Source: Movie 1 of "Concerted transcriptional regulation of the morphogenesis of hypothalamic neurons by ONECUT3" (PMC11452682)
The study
The authors ask what ONECUT3 does in developing neurons. As one test they transfect Neuro-2a cells, a mouse neuroblastoma line described as lacking ONECUT3 protein of its own, with an Onecut3 or a control plasmid, with or without ITX3, an inhibitor of the protein TRIO.

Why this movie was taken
It is one of four live-cell movies (Movies 1-4) comparing these conditions. The file's own condition is not labelled; from the way the text cites Movie 1 against Movie 3, it is probably the control-plasmid culture without inhibitor, but this is not certain. Single panel, greyscale transmitted light, no fluorescent marker, taken in an Incucyte SX5 with a 20× objective. The printed clock runs from 0d 0h 0m to 4d 20h 0m, about 1 h per frame judging from the frame count. No scale bar is visible in the frames seen.

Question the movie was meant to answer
Over several days in this condition, what happens to the cells' number, grouping, shape, processes and movement?

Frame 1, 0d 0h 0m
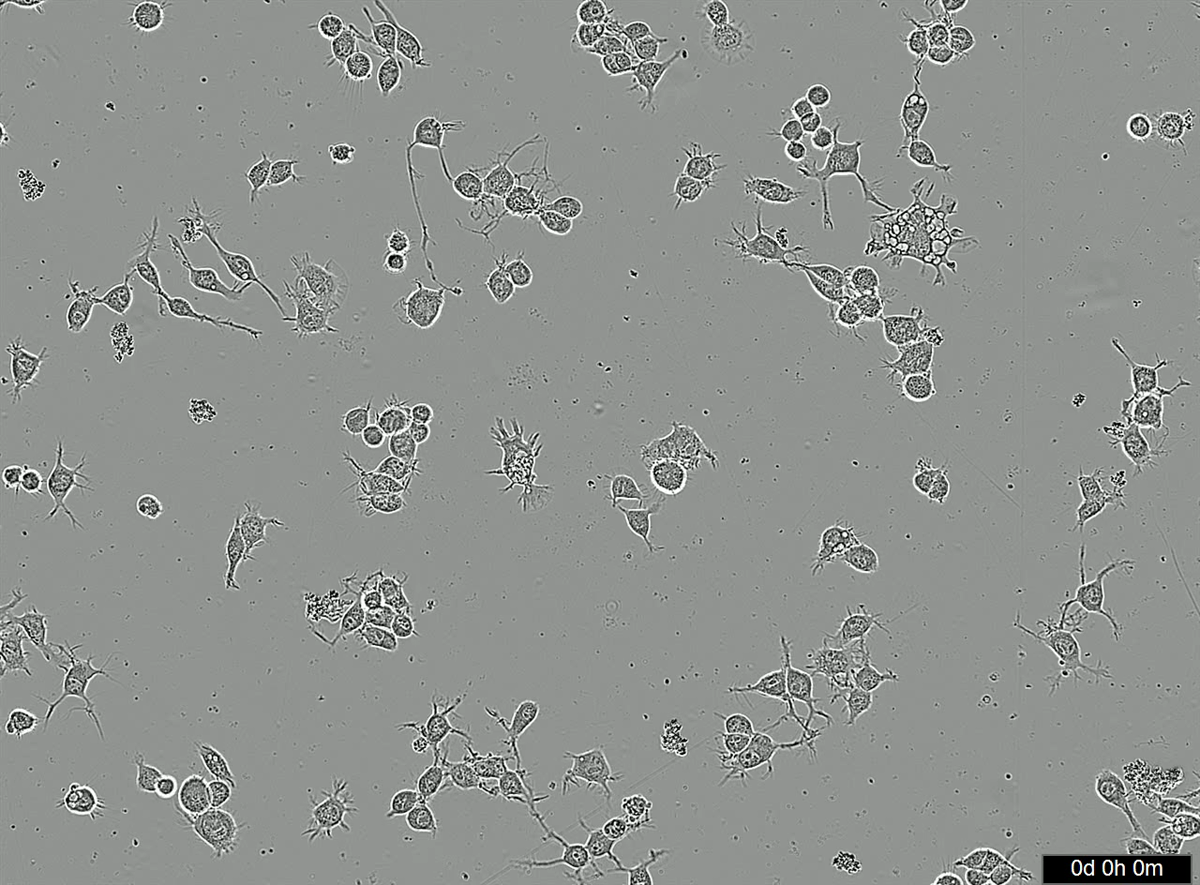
Neuro-2a cells are mouse neuroblastoma cells that keep dividing yet retain part of a neuronal programme: actin drives filopodia and lamellipodia at the cell edge, and microtubules extending behind them can consolidate a protrusion into a neurite. Rho-family GTPases balance this outgrowth against contraction, and TRIO, the target of ITX3, activates Rac1 and RhoG, which generally favour protrusion. The experiment asks whether ONECUT3 shifts cells along this axis; this culture, probably the control, should show how they proliferate, cluster and extend processes without it.

At the start the population is sparse and mixed, with single cells and small clumps separated by wide bare substrate. Many cells are already polarised: some are spindle-shaped, others bear several branched processes, and one sends a thin neurite several cell bodies long that ends beside another cell. Others spread fan-like lamellae or bristle with short spikes, which could be filopodia or retraction fibres. Smooth round cells, often in grape-like groups, are weakly spread; some may be in mitosis, but one frame cannot separate that from poor adhesion. Granular, fragmented bodies are probably dying cells, and one large spread cell is packed with vacuoles, suggesting stress, perhaps from transfection. Neurite-like processes therefore exist at baseline, so only their persistence or growth will be informative.

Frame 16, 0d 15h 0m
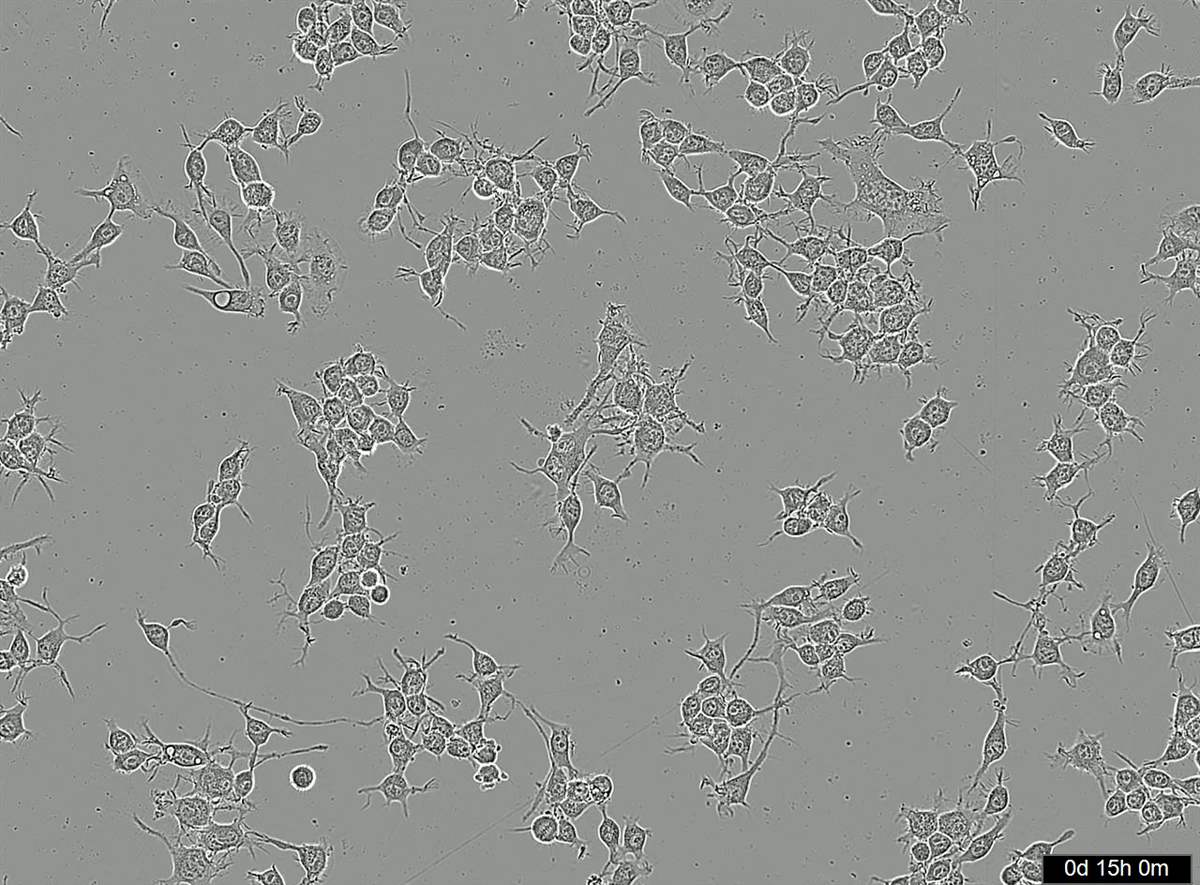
The population is expanding and its clumps are knitting into larger, better-spread islands. Bright round cells and touching pairs appear briefly in different places, as expected of mitosis, and cells are clearly more numerous by 15 h. Division is probably the main source of growth, with migration and contact capture joining neighbours: the scattered cells around the large vacuolated cell become one branching network. Fewer cells remain in smooth, grape-like groups, so much of the early roundness was probably incomplete spreading.

Individual processes turn over, partly because their owners round up. The cell with the long neurite is a bright sphere by 3 h, with only a short remnant of the shaft left; from 4 to 6 h two small cells spread along the old path. Mitosis with loss of the neurite is the likeliest course, although cleavage was not seen. Another cell trails a comparably long process by 13-15 h, its soma moving while the far end stays put.

The vacuolated cell rounds up by 4 h, is a large oval sphere at 5 h, and is respreading by 7 h with a single remaining vacuole. Its stress was therefore largely reversible. A smaller round cell lies against it at 6-7 h, so an unequal division is possible, as are volume recovery without mitosis and chance contact.

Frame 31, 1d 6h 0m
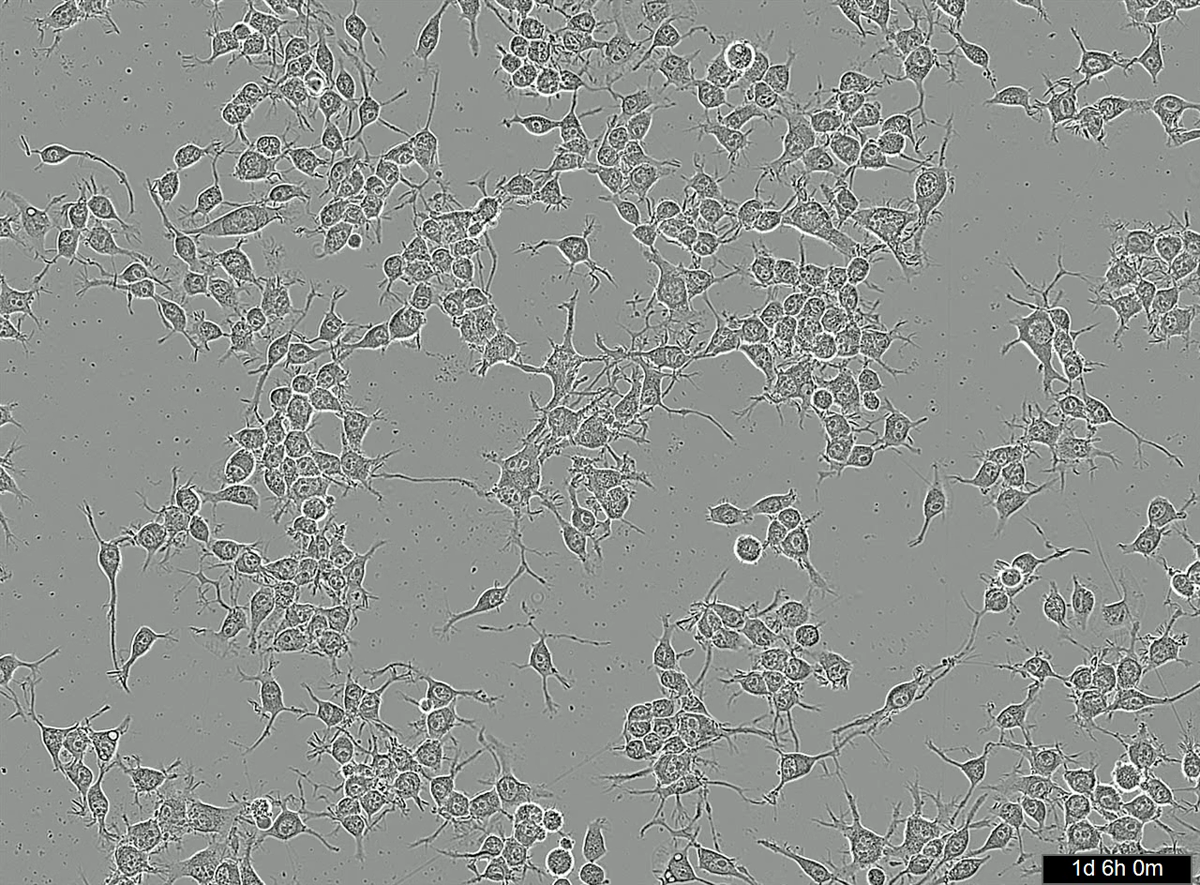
The islands are now joining into a network, and much of this happens by cells bridging gaps as well as by division filling them. Between the central spread cluster and the large island beside it, a branched cell at 18 h sends a long forked process into bare substrate. By 20 h taut processes span the gap, and by 1d 6h cell bodies occupy the bridge. Cells probably crawl along these contacts, with tension perhaps helping to draw the groups together.

Bright round cells and pairs keep appearing while numbers rise, so proliferation clearly continues; cell-like objects have roughly doubled since the start, a doubling time near a day. A few blebbing or shrunken cells suggest some death, outpaced by division.

The long process noted at 15 h lengthens by towing: the soma travels about five soma widths between 13 and 17 h while the far end stays put. It persists through 22 h, thins at 23 h, and is much shorter by 1d 0h, probably after its tip detaches. Most other cells still carry short, branched processes, giving no sign of population-wide differentiation.

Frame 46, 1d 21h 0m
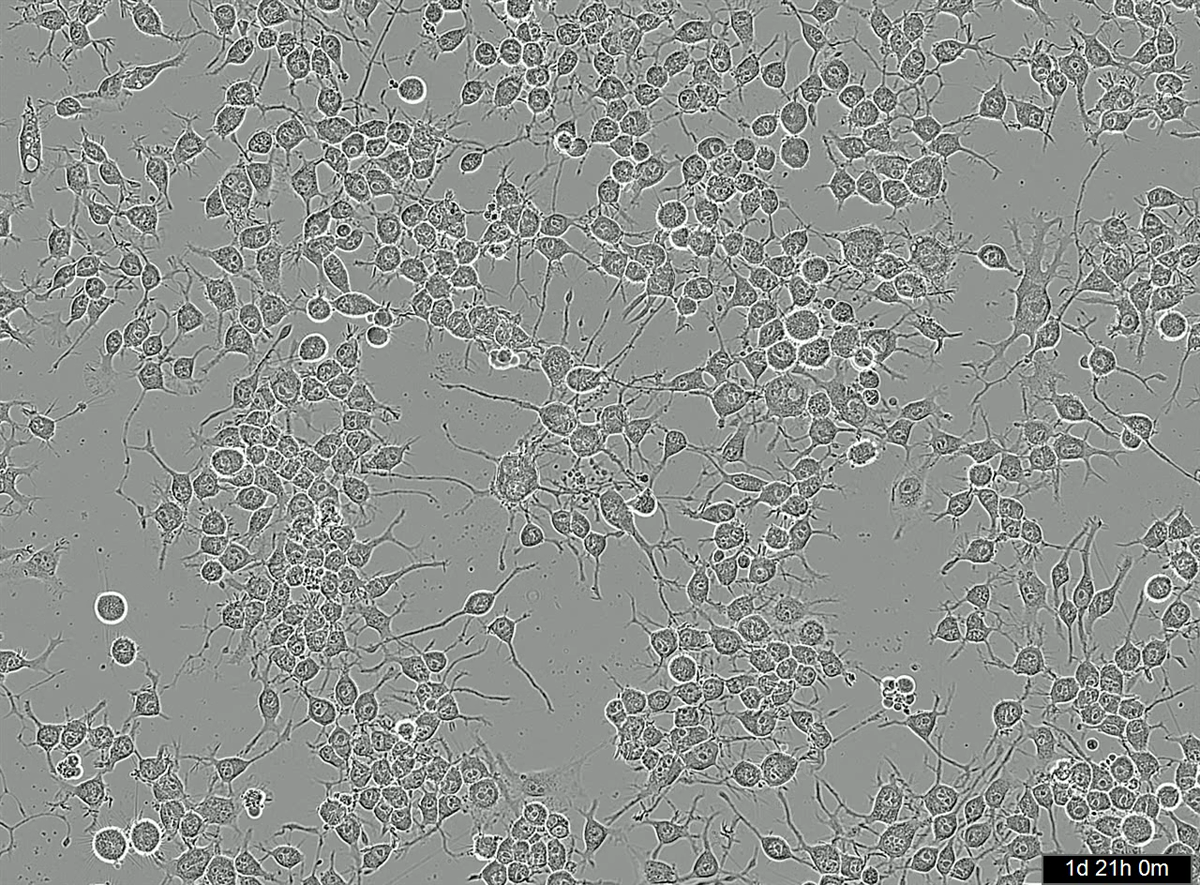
Proliferation is now filling the network from within: cell bodies crowd the bridge between the central cluster and its large neighbour, and bright round cells and pairs keep appearing. Several much larger cells sit among small ones, possibly polyploid after failed cytokinesis, though spreading could also enlarge them. Death is clearer too, with fragments accumulating in the central cluster from about 1d 14h and blebbed, apoptotic-looking groups elsewhere.

The central cells draw in their flat lamellae and become compact somata with thin, taut processes. These may be partly retraction fibres, but one thick process stays in place from 1d 6h to at least 1d 18h, so some extensions last much longer than others.

Extended shape remains reversible. A long bipolar cell in the lower-left gap is still elongated at 1d 18h, pulls in through 19h and is a smooth sphere by 20h, with one old process briefly left attached; by 21h only the sphere remains. Loss of adhesion with cortical contraction fits mitotic rounding, though detachment is possible. Conversely, a large cell near the right side spreads into a broad lamella from 1d 17h. Neither suggests stable differentiation.

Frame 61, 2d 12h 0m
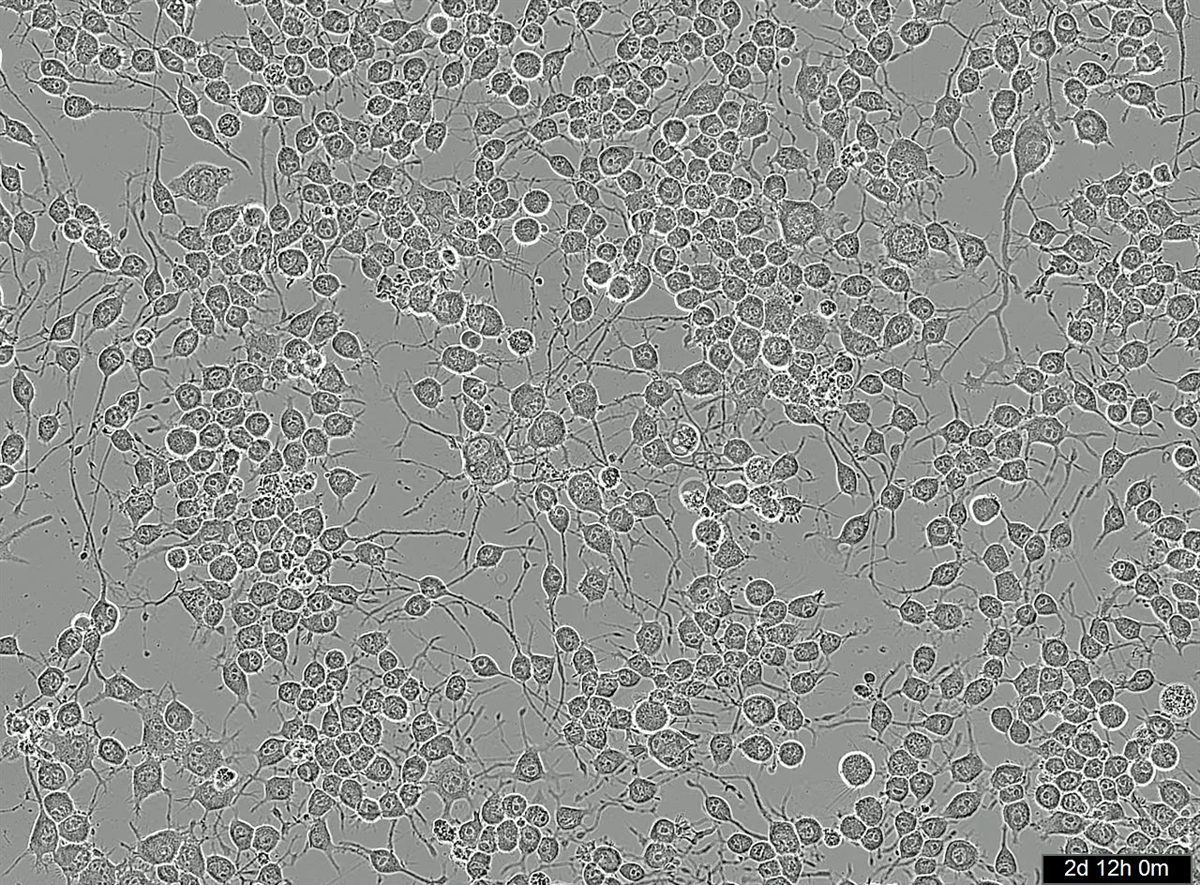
The population is still expanding, but crowding now brings more visible death. Somata pack tightly within the islands while gaps shrink, and bright round cells and pairs keep turning up, so division probably still outruns loss. Fragmented bodies collect at several foci inside islands; one beside the large cells of the central-right island becomes conspicuous between about 2d 7h and 2d 10h. Apoptosis with secondary breakdown is likely; crowding, depleted medium or delayed transfection stress could contribute.

Cells bordering the remaining gaps extend more long, thin processes, some running in parallel. Individual fates differ: a forked process in the central cluster thins by 2d 4h and is gone by 2d 7h, whereas the adjacent giant cell keeps processes facing the same gap throughout.

The large flat cell near the right side draws in its lamella and becomes polarised by 2d 10h. Its soma shifts away from a thick, branched process, so towing and contraction may explain the length as well as outgrowth. This looks neuron-like, but shape alone does not establish differentiation.

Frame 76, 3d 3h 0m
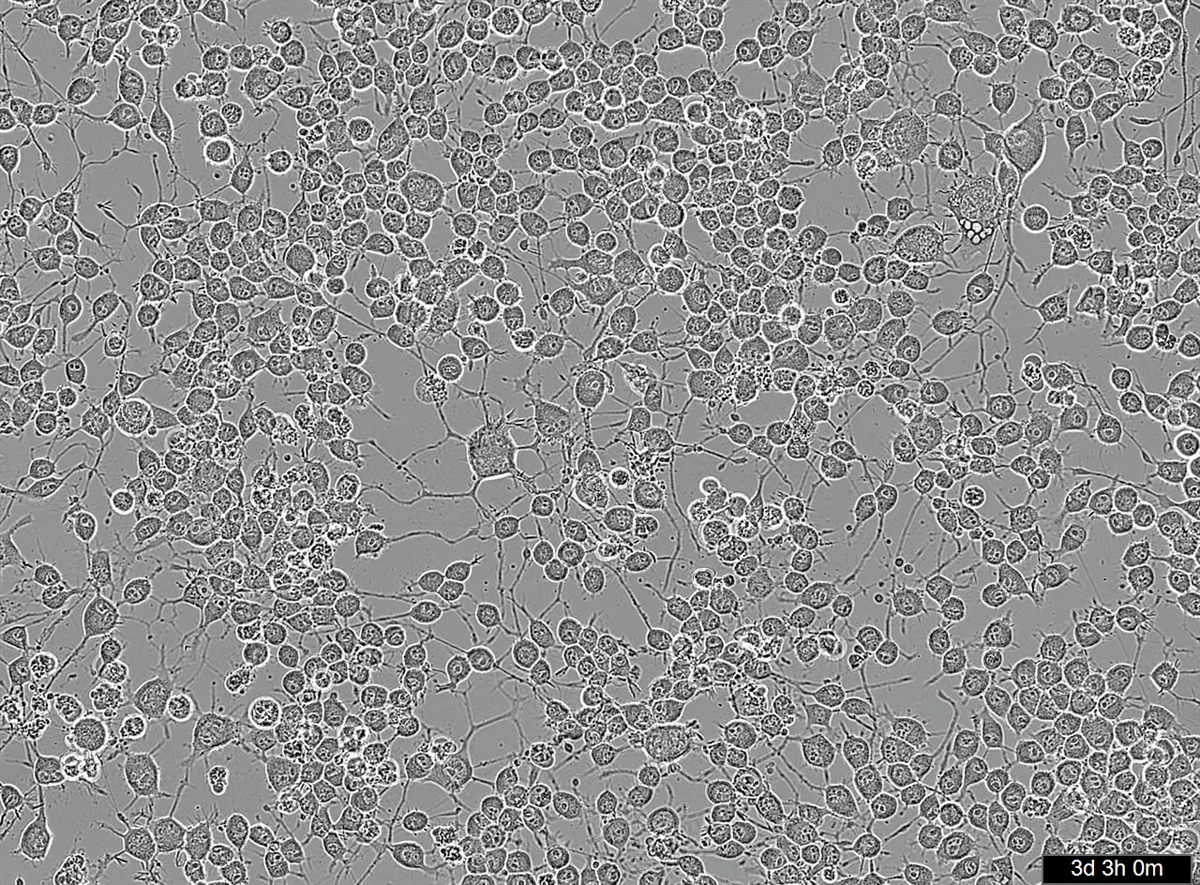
Cell loss is now catching up with division: granular, fragmented bodies spread from isolated foci through most islands, densest in the left island and lower-left groups, while only scattered bright round cells remain by 3d 3h. Coverage has stopped rising and the population is probably nearing a plateau, with crowding or depleted medium as plausible causes. The central gap stays largely open.

The giant cell beside that gap abandons its processes within an hour: polygonal and branched at 2d 18h, it is a bright sphere rimmed with fine fibres at 19h, nearly twice the diameter of ordinary rounded cells. It stays round for about two to three hours, then by 22h respreads as one body with no daughter beside it, and by 3d 3h bears new long, branched processes. Mitotic entry followed by failed cytokinesis would fit and would maintain polyploidy, though rounding without mitosis is possible. Its process network can thus be rebuilt within hours, so having processes does not mean a permanent neuronal commitment.

Near the right side, the polarised cell keeps its thick process but loses the fan-like end. A neighbouring giant cell is swollen with vacuoles by 2d 18h; they shift around the cell and become fewer by 3d 3h, suggesting partly reversible stress, while the cell itself creeps up to the polarised cell.

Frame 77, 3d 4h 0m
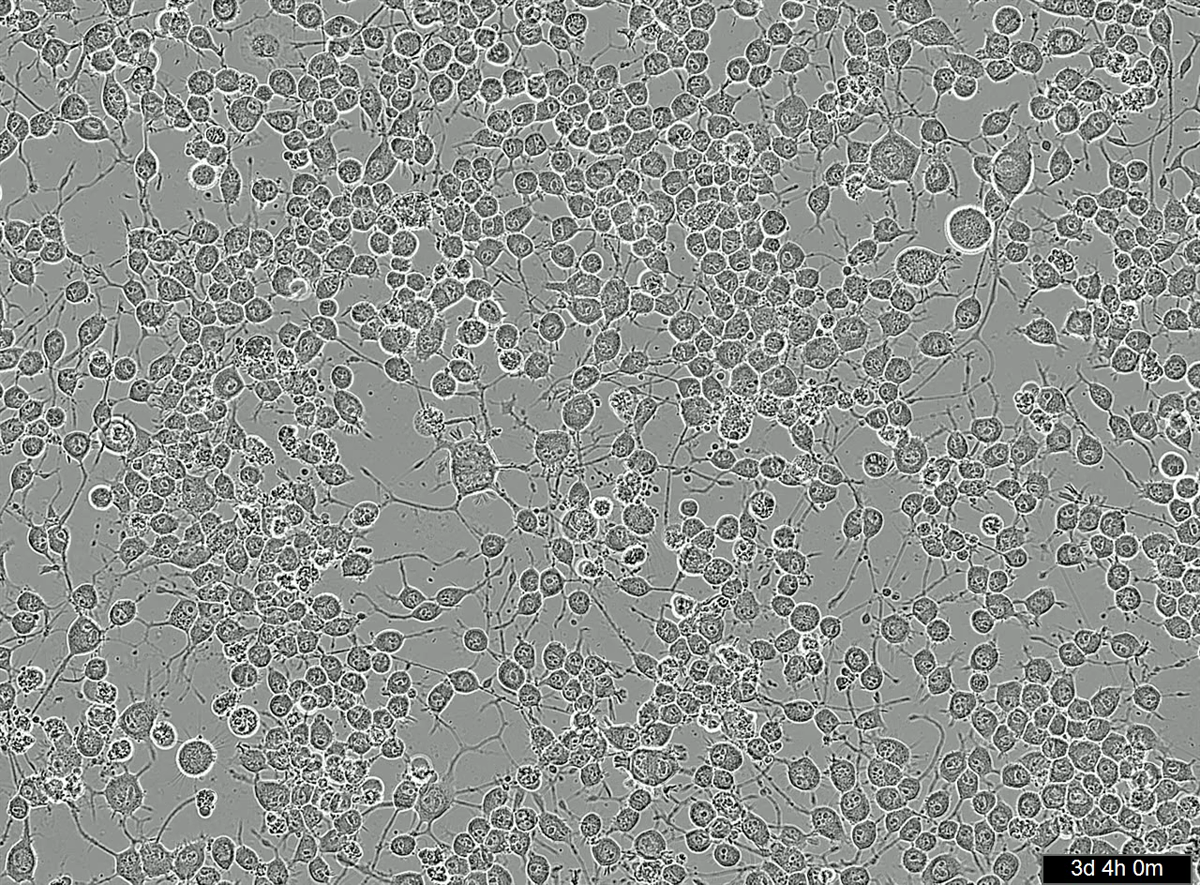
Rapid rounding of very large cells is the clearest change in this hour, while most of the network stays as it was. The vacuolated giant near the right side was flat and irregular at 3d 3h; it is now a smooth, bright sphere with no obvious large vacuoles. A large, spread cell in the lower-left group has also become spherical. Such fast loss of spreading requires weakened adhesion and probably cortical actomyosin contraction, which fits mitotic entry by large, possibly polyploid cells. Detachment under stress remains possible until they divide, respread or die.

Rounding is cell-specific: beside the right-hand sphere, the polarised cell keeps its thick process, and the central giant keeps its branches across the gap. Many thin processes between smaller cells also persist, so turnover is slow on this timescale. Granular, dying bodies remain widespread, but one hour shows no clear change in overall cell number.

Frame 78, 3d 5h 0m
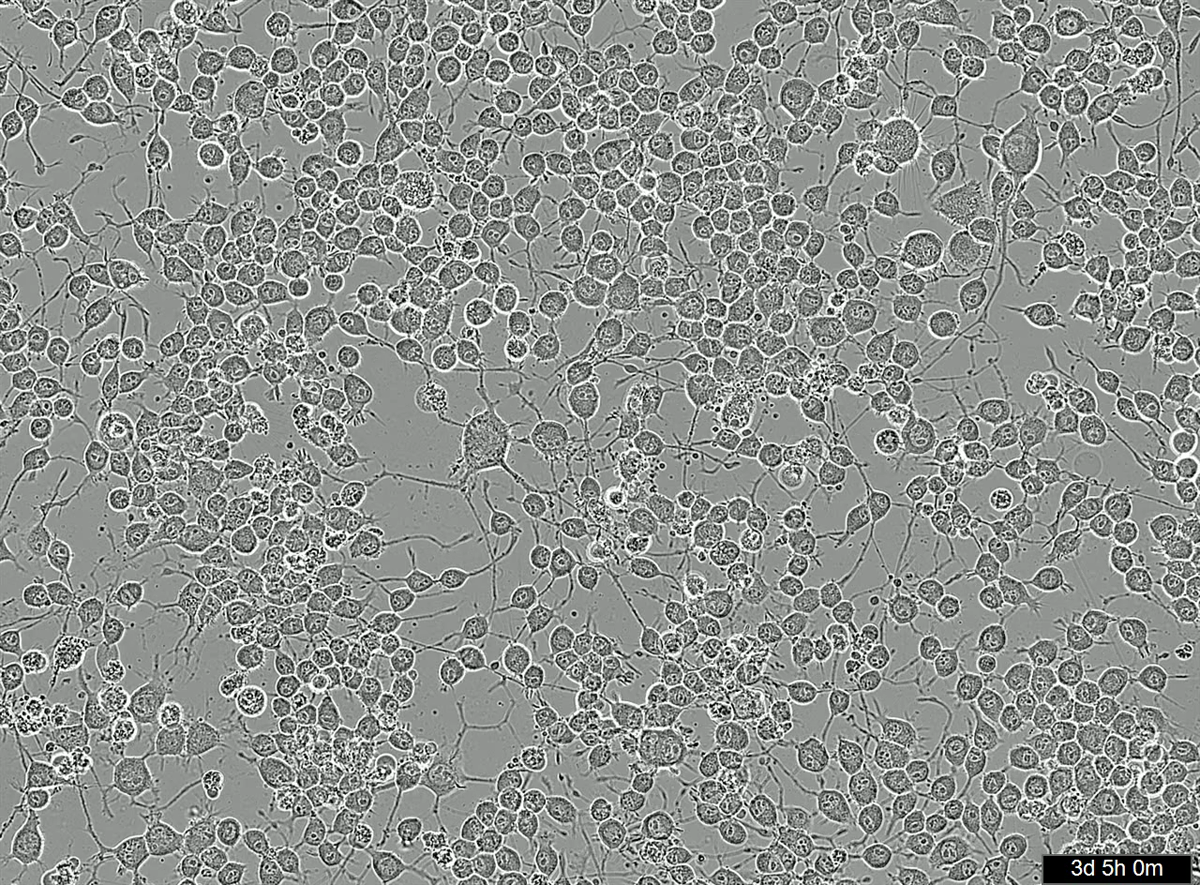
The large cells' rounding is resolving quickly, which strengthens mitosis over stress detachment. Where the lower-left sphere stood, two similar cells now press together along a straight shared border, as expected of sister cells just after cytokinesis. Where the giant sphere stood near the right side, two large, flattened cells also lie together, one already with a ragged adhesive edge, and a smaller body sits between them. Division with daughter respreading within the hour is the likeliest reading, although cleavage fell between frames. Polyploid cancer cells can divide into more than two (PMC6721694), but the small body's origin is unclear here. At least some oversized cells therefore seem to complete cytokinesis rather than only re-enlarging.

Nearby, another giant does the reverse: flat and polygonal at 3d 4h, it is now rounded within a halo of fine radial fibres. These are probably retraction fibres, left attached as the cortex contracts; interphase cells that lose adhesion can form them too (PMC10165398), so they do not prove mitosis. A smaller cell beside the polarised cell's thick process also becomes round.

The polarised cell's process and the central giant's branches persist, so adhesion changes remain cell-specific. Granular debris is still widespread, with no clear net change in number.

